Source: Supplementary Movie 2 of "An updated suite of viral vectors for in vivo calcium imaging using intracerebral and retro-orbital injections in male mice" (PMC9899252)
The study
The authors deliver genetically encoded calcium indicators to the mouse brain with PHP.eB AAVs, injected either into the blood (retro-orbital sinus) or directly into cortex, and compare untagged indicators with versions carrying tags meant to keep them in the cell body.

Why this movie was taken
It shows one tagged indicator after retro-orbital injection. Neurons in primary visual cortex of a male mouse express EE-RR-jGCaMP8m (synapsin promoter), a green sensor, shown here in grey, that brightens when calcium rises. EE-RR is the soma-targeting peptide. Single panel, in vivo two-photon imaging (920 nm) through a cranial window; mice were awake, head-fixed and free to run on a wheel. Images were acquired at 30.9 Hz and the video is averaged across 20 frames; the playback timing is not stated. No clock or scale bar. Depth (mostly 150-200 µm in the study), weeks after injection, and whether visual stimuli were shown are not stated for this movie.

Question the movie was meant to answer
How bright is the signal, where is it located, and does it change over time in individual cells?

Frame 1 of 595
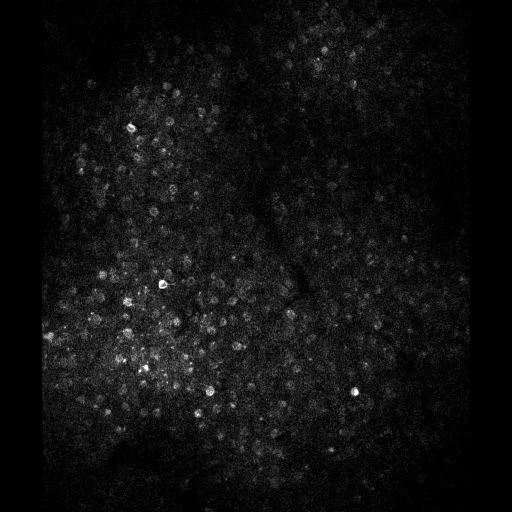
These are cortical neurons in the primary visual cortex of an awake mouse, probably layer 2/3 if the depth matches the rest of the study. When such a neuron fires, voltage-gated channels admit calcium, which binds the calmodulin part of jGCaMP8m and makes it fluoresce more; pumps and buffers then clear the calcium. The virus crossed from blood into brain, so many neurons carry the sensor, and the EE-RR peptide should hold it near the soma, reducing contamination from neighbours' dendrites and axons. The movie tests whether each cell body then reports its own activity.

At this moment most somata glow weakly, as expected if they hold little calcium between spikes, while a handful are much brighter. Many cells appear as rings because the sensor fills the cytoplasm and is largely kept out of the nucleus. The brightest ringed neuron also shows a short stretch of process, and small puncta lie between somata, perhaps neurite cross-sections, so confinement is strong but incomplete. An unlabelled, elongated gap between cells is probably a blood vessel or its shadow. One frame cannot separate active neurons from those that simply express more sensor; a few compact, filled cells could be overexpressing it. Only changes over time will tell.

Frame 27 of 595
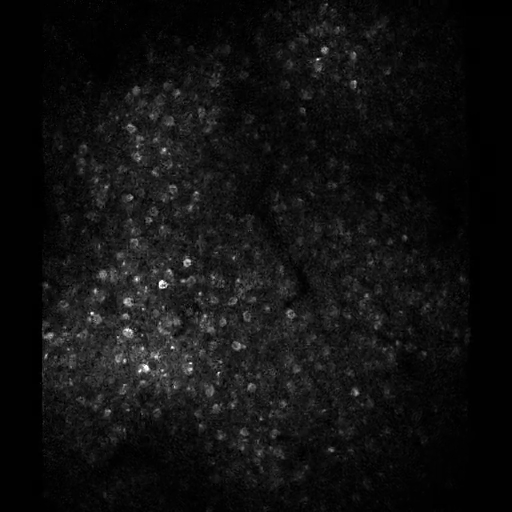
Individual neurons are clearing and admitting calcium on their own schedules, so at least part of the brightness spread in the first frame was activity. The brightest ringed neuron at the upper left dims early, and the compact, filled cell at the lower right fades more gradually to a weak glow. That weakens the idea that overexpression alone made it bright. Pumps and buffers are probably lowering calcium in both cells after spikes fired before the movie began.

Other somata rise instead. The persistently bright neuron with the short process dims partway through, then recovers. A soma just beside it, barely visible at first, brightens late and is already declining by the end. The pair may share input, but one coincidence cannot show that. Most cells around them hold steady, which argues against a focus or laser change and fits signals confined to single somata, as EE-RR intends. Frame averaging blurs onsets, so single spikes cannot be resolved.

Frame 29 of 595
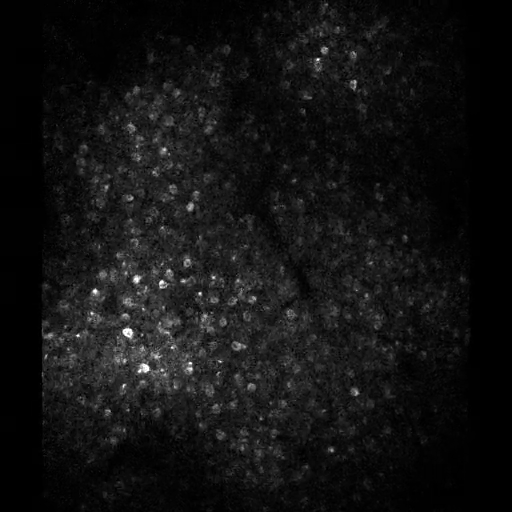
Neurons across much of the field are taking up calcium together, the first broad, near-synchronous rise so far. The clearest gains are in the densely labelled lower-left region: the ringed neuron brightens in both steps until its darker centre is nearly masked, a soma above it grows from a faint spot, and the brightest compact cell below rises too. Dozens of fainter somata follow, one well apart toward the vessel-like gap, and the haze between cells brightens by about 9%. Some 88 of about 500 detectable cell bodies gain clearly while only seven lose. A depth shift should hide cells as readily as it reveals them, so calcium entry explains this imbalance better.

Two bright neighbouring neurons dim instead, probably as pumps and buffers clear calcium after earlier firing. jGCaMP8m responds much faster than these averaged frames, which also overlap in time, so the two steps show one smeared rise and cannot give the order of onset. Shared visual, running-related or arousal input could drive so many cells at once; this interval cannot tell which.

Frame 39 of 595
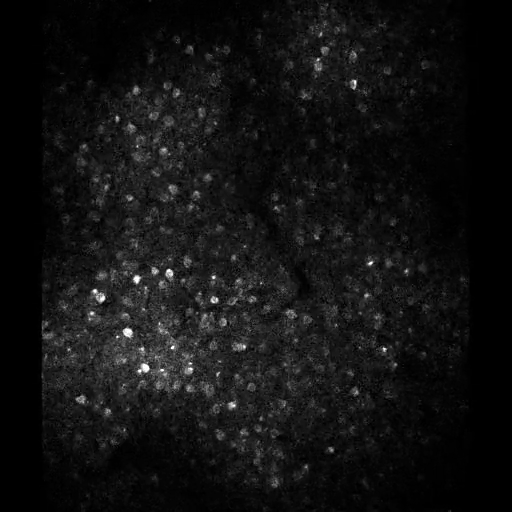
The broad calcium rise reaches its peak and then starts to break up cell by cell. About 155 of some 500 detectable cell bodies are brighter than before the rise and only about ten are dimmer, while the haze between them gains roughly 20%, as expected if neurites and out-of-focus somata join in. The lower-left ringed neuron and the brightest compact cell become filled discs. Their signal reaches the top of the display range there, so strong calcium masks the nucleus rather than the plane necessarily missing it. Other ringed somata brighten in place with their outlines unchanged, which also favours calcium over movement. A slight depth shift may still add to the weaker changes.

The peaks are staggered. A soma in the upper dense region and one near the vessel-like gap peak early and fade, whereas a ringed neuron on the left, beside a soma that is already bright, appears midway and is still strong near the end. In one adjacent pair, one soma dims as its neighbour brightens and stays bright. A forked process, probably a dendrite, brightens near the peak and then weakens, consistent with calcium entering neurites too. Shared input probably started this event, and each cell then fired for its own length of time.

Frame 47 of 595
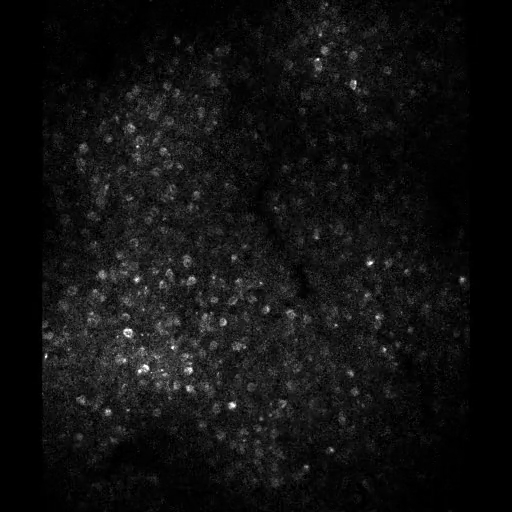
The broad activity is subsiding as calcium is cleared, and a few neurons take their own turns. The somata that dominated the peak, including a group above the lower-left ring and the ringed neuron to its left, lose most of their extra signal within a few frames, and the haze falls with them. The lower-left ring also dims, and its dark nucleus returns once the signal no longer saturates, so its filled look came mainly from strong calcium rather than sensor entering the nucleus. The plane may have settled slightly in depth as well, but nearly all the bright cells lose signal together, as the end of a shared event predicts.

Two neurons at the lower edge of the dense region are out of step. Both brighten over the first few frames, peak near the middle and then partly dim, while somata beside them change little. At the end another soma in the dense region, faint until now, brightens. These later peaks suggest cells recruited on their own schedules after the shared drive had passed.

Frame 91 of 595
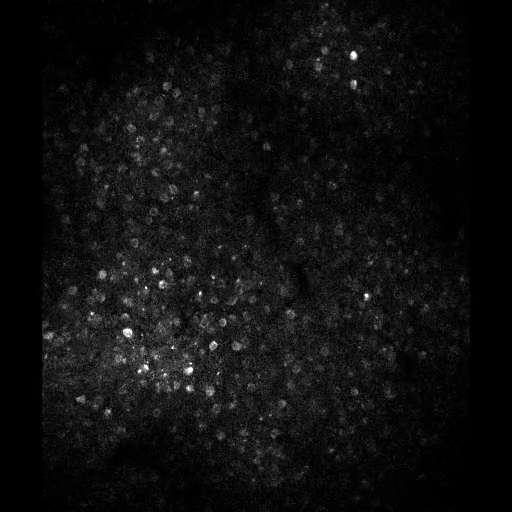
Neurons now fire one at a time rather than as a crowd: single cells admit and clear calcium while their neighbours stay sharp. The lower-left ringed neuron declines slowly from its earlier burst through the first half of the interval, flares abruptly until its nucleus is masked and a short process shows, then partly fades with its ring returning. Somata around it barely change, so a calcium influx during a burst, followed by clearance, explains this better than movement. It also confirms that strong calcium can hide this cell's nucleus without any change of depth.

Other neurons respond at other times. Two somata just below it brighten briefly before that flare, while another at the dense region's lower edge stays bright for longer before dimming. In the upper-right group, a faint ringed neuron surges only at the end. This staggering suggests individual rather than shared firing.

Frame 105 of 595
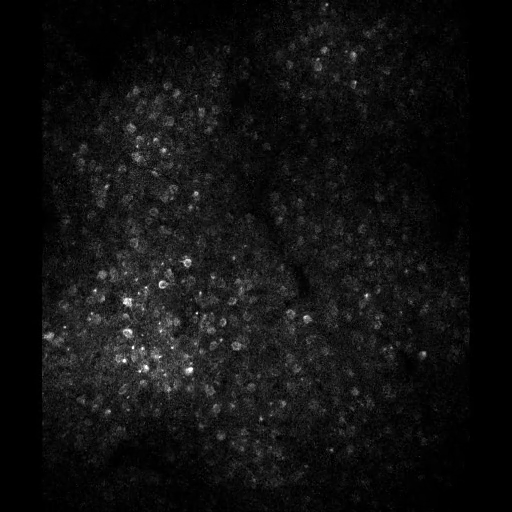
One set of neurons quietens, then a different set becomes active. The bright pair in the upper-right group fades gradually, and the strongly active lower-left neuron dims enough for its dark nucleus to show again, as expected if calcium is being cleared after firing. A ringed neuron to its right loses most of its brightness within the first few frames, while the soma beside it stays sharp and holds its signal until late. That local contrast favours calcium clearance over movement.

In the last few frames, calcium probably rises in at least four separate somata: one just above the lower-left ring, one higher in the dense region with a short process, one beside the vessel-like gap and one far to the right. Their near-coincidence could reflect shared visual or running-related input. However, the haze and puncta in the dense region also strengthen then, so residual neurite signal, out-of-focus somata or a slight depth shift may contribute.

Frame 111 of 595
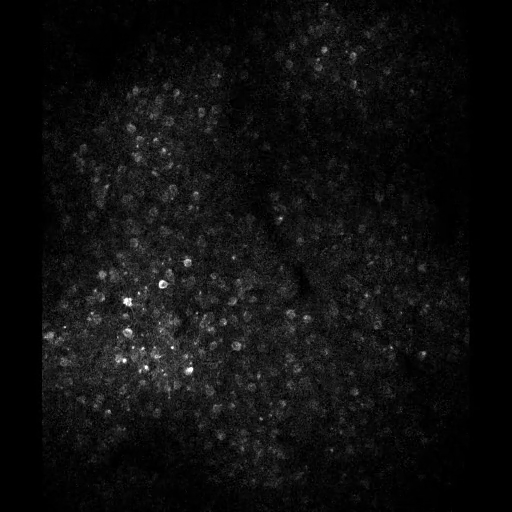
Neurons that rose almost together are now parting ways, so any shared drive was brief or affected each cell differently. Of the four somata that brightened at the end of the last interval, the one with the short process in the upper dense region, the one beside the vessel-like gap and the one far to the right all fade. The fourth, just above the lower-left ring, stays very bright, suggesting continued firing. A ringed neuron between it and the fading cell brightens gradually with its dark nucleus still visible. A stable outline with opposite changes next door favours calcium over movement.

The persistently bright soma also shows thin, branching processes, probably its dendrites. EE-RR evidently leaves some sensor in neurites, and strong calcium entry reveals it. Its filled look could be saturation or sensor in the nucleus. Farther up the vessel-like gap, another small soma brightens late, again on its own schedule.

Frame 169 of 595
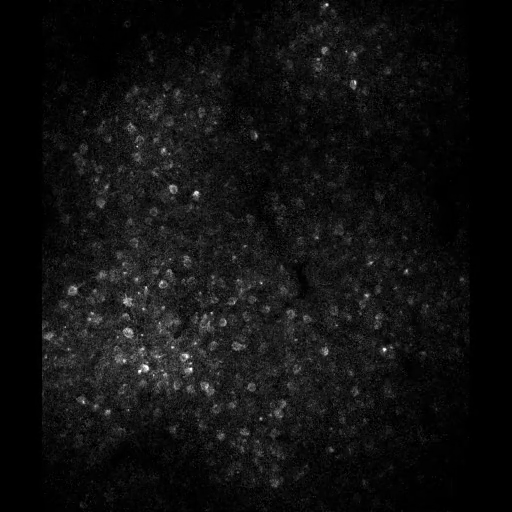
Neurons fall quiet and then a new, scattered set becomes active. The soma just above the lower-left ring, which had stayed very bright, drops to a weak glow by the next sampled moment, so its strong firing probably ended and calcium was cleared. The ring below it stays bright with its dark nucleus visible, which argues against movement as the cause. The ringed neuron to their upper right dims, recovers once, then settles lower, while a soma to its left brightens only during that recovery. Brief bursts would explain both.

By the end, calcium probably rises nearly together in separate somata: an adjacent pair in the mid-left region, one beside the upper vessel-like gap, one at the far left, one in the upper-right group and one far to the right. Shared visual or running-related input could drive them, but the gap's outline also changes slightly, so a small depth shift may reveal some. Most surrounding neurons stay dim, suggesting sparse activity.

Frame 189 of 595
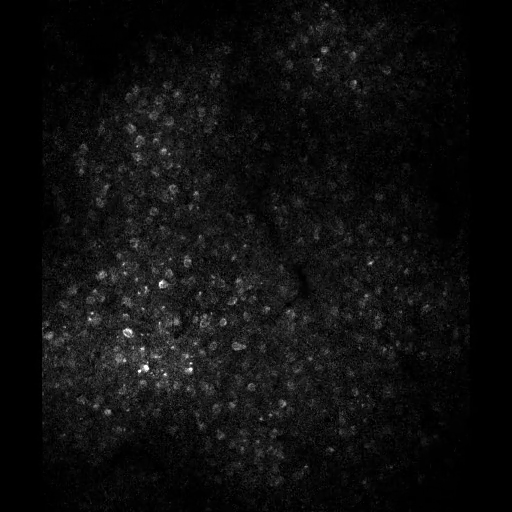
The lower-left ringed neuron goes through a clear calcium transient. It brightens within a few frames until its nucleus is masked, stays that way briefly, then fades more gradually until the dark nucleus returns. Its position holds and nearby somata stay sharp, so the filled look here probably comes from strong calcium signal saturating the image rather than from a depth shift. In other work jGCaMP8m decays in well under a second, so the long fade probably reflects firing that tapers off, stretched by frame averaging.

The neurons that had just risen together fall out of step. The soma beside the upper vessel-like gap fades early, while one of the mid-left pair brightens further before dimming, as does the far-left cell with its process. Others take over: two somata at the left of the dense region and an elongated one to the right of the ring brighten midway, then fade. Another, above and to the ring's right, rises only at the end as most others quieten.

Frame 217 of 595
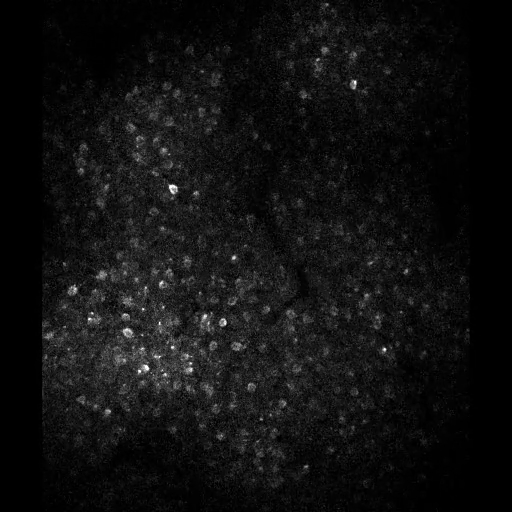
The neuron above and to the right of the lower-left ring fires again before its earlier signal is fully gone. It dims, flares abruptly near the middle with a short process visible, then fades stepwise to a weak glow. The ring beside it stays sharp and nearly steady, its dark nucleus visible, so a second calcium influx followed by clearance explains this better than movement. Repeated bursts in one cell are what an activity signal, rather than high expression, should give.

A new set switches on at the very end. One mid-left neuron, only a modest ring until then, surges with a stub of process, while somata at the far left, right of the ring and in the upper-right group also brighten. Their closeness in time hints at shared input, though slight movement could reveal the smaller ones. By contrast, the compact, filled cells below the ring stay bright throughout; high sensor content or sustained calcium could each explain them.

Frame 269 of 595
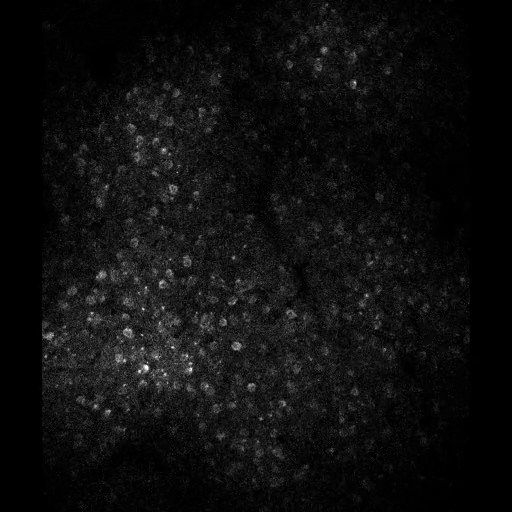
A scattered set of neurons that had brightened together falls quiet, lights up together again, then settles. The mid-left neuron, the far-left soma, the small ringed soma right of the lower-left ring and the bright upper-right cell all dim early, brighten again near the middle, then fade. Only the upper-right cell brightens once more before the end, so membership is not fixed. By the end the mid-left neuron is a modest ring with its nucleus visible, as expected after calcium clearance.

This repeated pairing strengthens the case for shared input, perhaps visual or running-related. The vessel-like gap is no sharper at the two bright moments than between them, and the lower-left ring stays steady, so shared calcium rises explain the pattern better than cells moving into focus. A small shift cannot be excluded for the faintest members, and running could both move tissue and drive neurons.

One soma above and to the right of that ring instead peaks briefly just before the set brightens again, suggesting its own firing. The brightest compact cell below the ring remains bright through both episodes, so high sensor content seems plausible there, though sustained calcium remains possible.

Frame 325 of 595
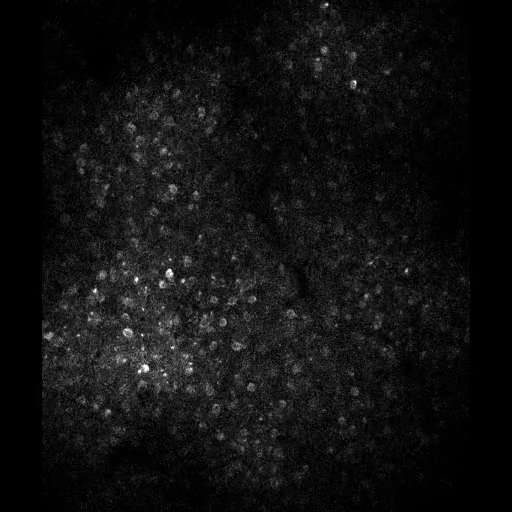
Neurons fire in a brief, staggered sequence, and then part of the group from the early broad rise lights up again. A soma at the lower edge of the dense region brightens first, then one just left of the brightest compact cell. Next, a far-left soma, the mid-left neuron and a ringed soma right of the lower-left ring light up together, followed by one just above that ring. Each is bright for less than about ten frames, close to the span over which the frames are averaged, so the bursts themselves may be shorter.

After a lull, a soma above and to the right of the ring surges, along with two small, compact bodies to its left and another far to the right. The surging soma and both compact bodies also brightened in the early field-wide event. A repeat by the same cells favours shared input, though a similar depth shift could reveal the smaller bodies again.

The lower-left ring stays sharp and nearly constant throughout, so movement alone cannot explain the local flashes. Its steady glow may now reflect sensor content or sustained calcium. The brightest compact cell changes only modestly now; since it brightened strongly in the early event, its high glow probably combines abundant sensor with some calcium.

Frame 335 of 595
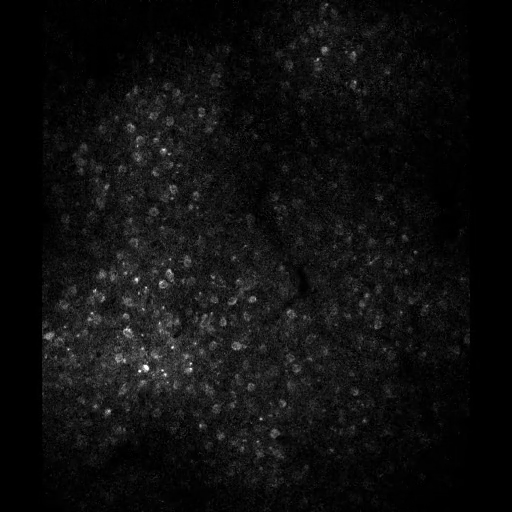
The group that began to surge at the end of the last interval reaches its peak and then quietens. The two compact bodies left of the bright soma keep rising for the first few frames, and a ringed neuron toward the vessel-like gap peaks at the same moment. That neuron also brightened in the early broad event, so its rise here is probably part of the shared response rather than a separate burst. All then fade within a few frames as calcium is probably cleared. The soma above and to the right of the lower-left ring peaks slightly earlier and declines to a modest ring with its nucleus visible, while the soma touching it hardly changes. The bright upper-right neuron dims over a similar period and the small far-right body disappears.

The haze between cells falls along with the somata, and the lower-left ring loses a little signal but keeps its outline and position. Calcium clearance therefore explains most of the dimming, though a slight depth shift could add to the weakest losses. A soma near the lower edge brightens only as the others fade, on its own schedule. The brightest compact cell and its small satellites persist, which still fits high sensor content.

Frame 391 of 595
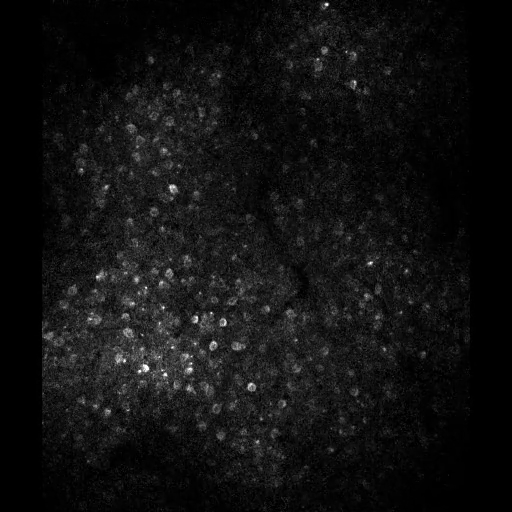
Separate neurons fire early, and a local set then becomes active together at the end. The soma just above the lower-left ring and a ringed soma well to the ring's right flare at the same moment. Both then fade within a few frames, and the second flares again at the end, as expected if a new burst readmits calcium.

That second flare comes with rises in at least three nearby somata, including one that had been faint, while the paired soma beside it stays nearly constant. Dark nuclei remain visible in several, so the signal is mainly cytoplasmic and separable cell by cell. Shared input is plausible, though a slight depth shift could contribute.

The mid-left neuron fires repeatedly rather than continuously. It flares with that first pair, falls to an intermediate ring, flares again until its nucleus is masked, drops once more and rises a third time with the local set. Separate bursts, each followed by partial clearance, would produce this. The lower-left ring keeps its shape and changes little, and the brightest compact cell shows no distinct burst here.

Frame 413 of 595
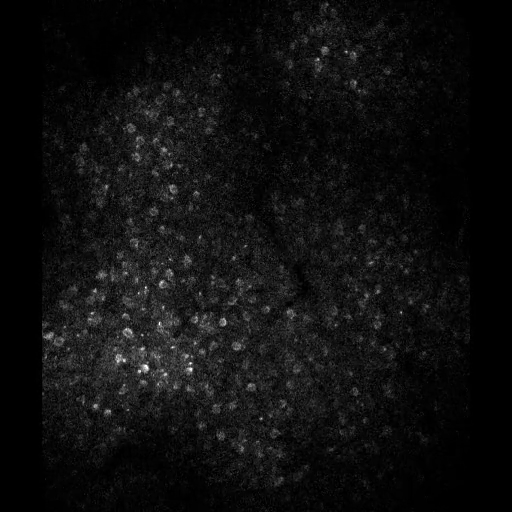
The group of neurons that rose together goes quiet cell by cell, while a second, smaller group briefly takes over. Right of the lower-left ring, two of the earlier somata lose most of their brightness by the next sampled moments, while a third stays bright briefly and then dims stepwise to a modest ring. All carry the same sensor, so the different fades probably reflect how long each cell kept firing, though calcium load and buffering could also differ. Mid-left, the repeatedly bursting neuron also fades to a ring with its nucleus visible.

A ringed soma in the upper dense region does the opposite early on. It flares until its nucleus is masked, then declines over several frames, while the soma just below it stays faint and sharp, which favours calcium over movement. It is not alone: a compact body to its left and a ringed soma to its right, both partners in the early broad event, brighten at the same time, as does the haze. Part of the same set may again be receiving shared input, with others joining only weakly.

By the end few cells are strongly bright. Slight depth movement may add to the weaker changes. The lower-left ring and brightest compact cell persist, which still fits high sensor content.

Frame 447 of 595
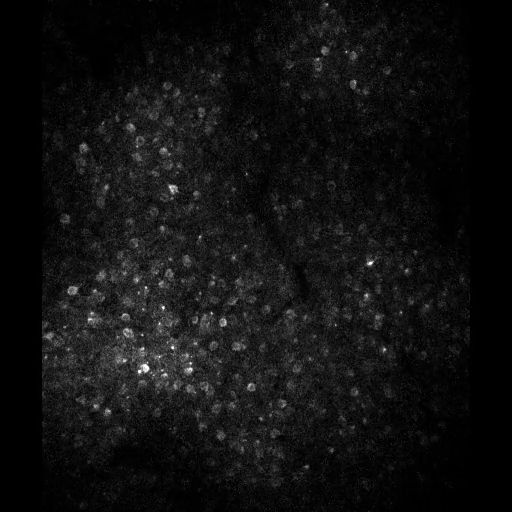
Neurons fire in brief, separate rounds and then several light up at once. Early on, at least five scattered somata flash at the same moment: two to the right of the lower-left ring, one just above it, one in the upper dense region and a compact body beyond the vessel-like gap. All fade within a few frames, while the soma just left of the brightest compact cell only dims, probably clearing calcium. Mid-interval, a soma above the lower-left ring brightens for a short while beside a paired cell that changes little, then returns to a modest ring, which favours a single-cell burst.

At the end, the mid-left neuron flares again, masking its nucleus, so its earlier quiet was not loss of sensor. A previously faint left-edge soma surges with it. A compact body beyond the gap also flares, close to but distinct from the one that lit up early. Mid-left and left-edge cells have risen together before, so shared input is plausible. The gap is no sharper than before and the lower-left ring keeps its shape, so movement is not needed to explain the strong changes. The brightest compact cell drifts slightly brighter without a distinct burst.

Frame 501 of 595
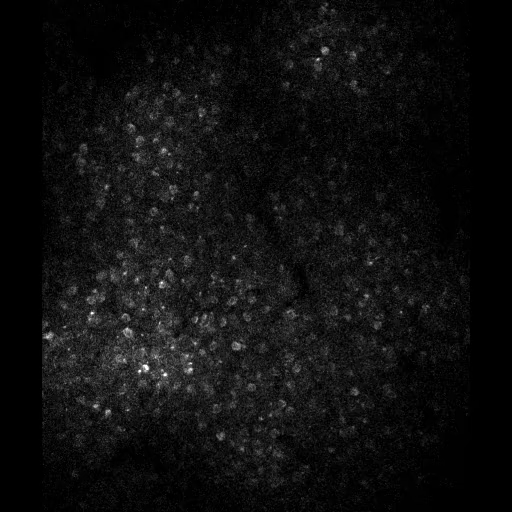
The neurons that surged together fall quiet, and activity then passes through two further rounds. The mid-left neuron brightens a little further, then fades over several sampled moments to a ring with its nucleus visible, and the left-edge soma beside the dense region sinks towards background. This probably reflects calcium clearance as firing tapers.

Midway, the compact neuron at the lower right that was among the brightest at the start of the movie fires strongly again, stays bright briefly, then dims. Its first fading was therefore the end of activity, not loss of sensor. Over a similar period two compact bodies in the upper dense region and a ringed soma toward the vessel-like gap light up and fade. These same cells brightened together in the early broad event and again later, so this third joint appearance supports a recurring, commonly driven group. The smallest could still be slices of somata or neurites.

Near the end, the compact body beyond the gap flares again, together with one beside the upper gap, an upper-right soma and one just below the brightest compact cell. All have dimmed by the last frame. Repeated flaring favours activity, although a brief depth shift could add to this synchrony. The lower-left ring and brightest compact cell persist without a distinct burst.

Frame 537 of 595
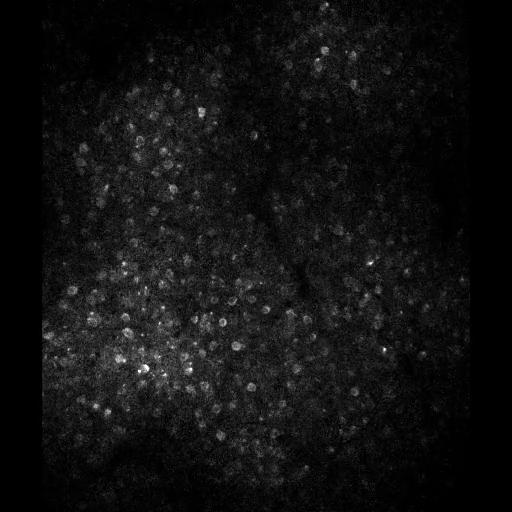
Neurons here fire in short turns, and adjacent cells hand over rather than rise together. First, a soma above the lower-left ring and a compact one to the right of the brightest compact cell flare at the same moment, then drop back by the next sampled one. The soma just left of that compact cell then brightens, holds briefly and fades. This neuron has flared and dimmed before, so it is probably bursting repeatedly.

To the ring's right, one soma peaks and dims just as a close neighbour brightens with its nucleus still visible. Such opposite changes favour separate calcium signals over movement, and fit EE-RR limiting cross-talk. A left-edge ringed soma rises more gradually and stays bright.

At the end, an upper dense-region soma surges, with small bodies beyond the vessel-like gap and one beside its upper part. The gap gains no contrast at that moment, so calcium is the simpler explanation, though a slight depth shift could still reveal the smaller ones. The lower-left ring and brightest compact cell show no distinct burst.

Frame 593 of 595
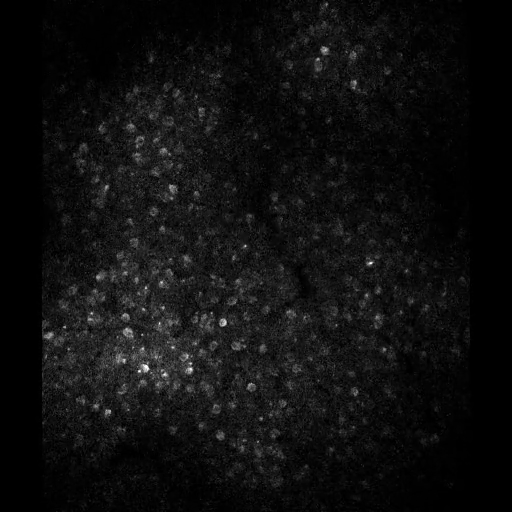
Neurons that surged together fall quiet, and one soma then bursts twice. The upper dense-region soma, the body beside the upper gap and the left-edge ringed soma have dimmed by the next sampled moment, as has a bright soma to the right of the lower-left ring, probably through calcium clearance. A few dense-region cells and the haze then brighten modestly for a short while.

A close neighbour of that dimmed soma flares midway until its nucleus is masked, fades almost to its resting ring, and flares again just as strongly near the end before starting to decline. Cells around it stay in focus and the lower-left ring hardly changes, so two bursts, each followed by clearance, explain this better than movement. Two somata below the compact cells brighten around the first flare. The second flare coincides with rises in an upper-right soma and a faint soma to its lower right, perhaps from shared input. The small body beyond the gap brightens and dims repeatedly on a partly similar schedule.

The brightest compact cell stays bright without a distinct burst, so brightness at any one moment does not report firing. Changes over time do, and most occur in individual somata.

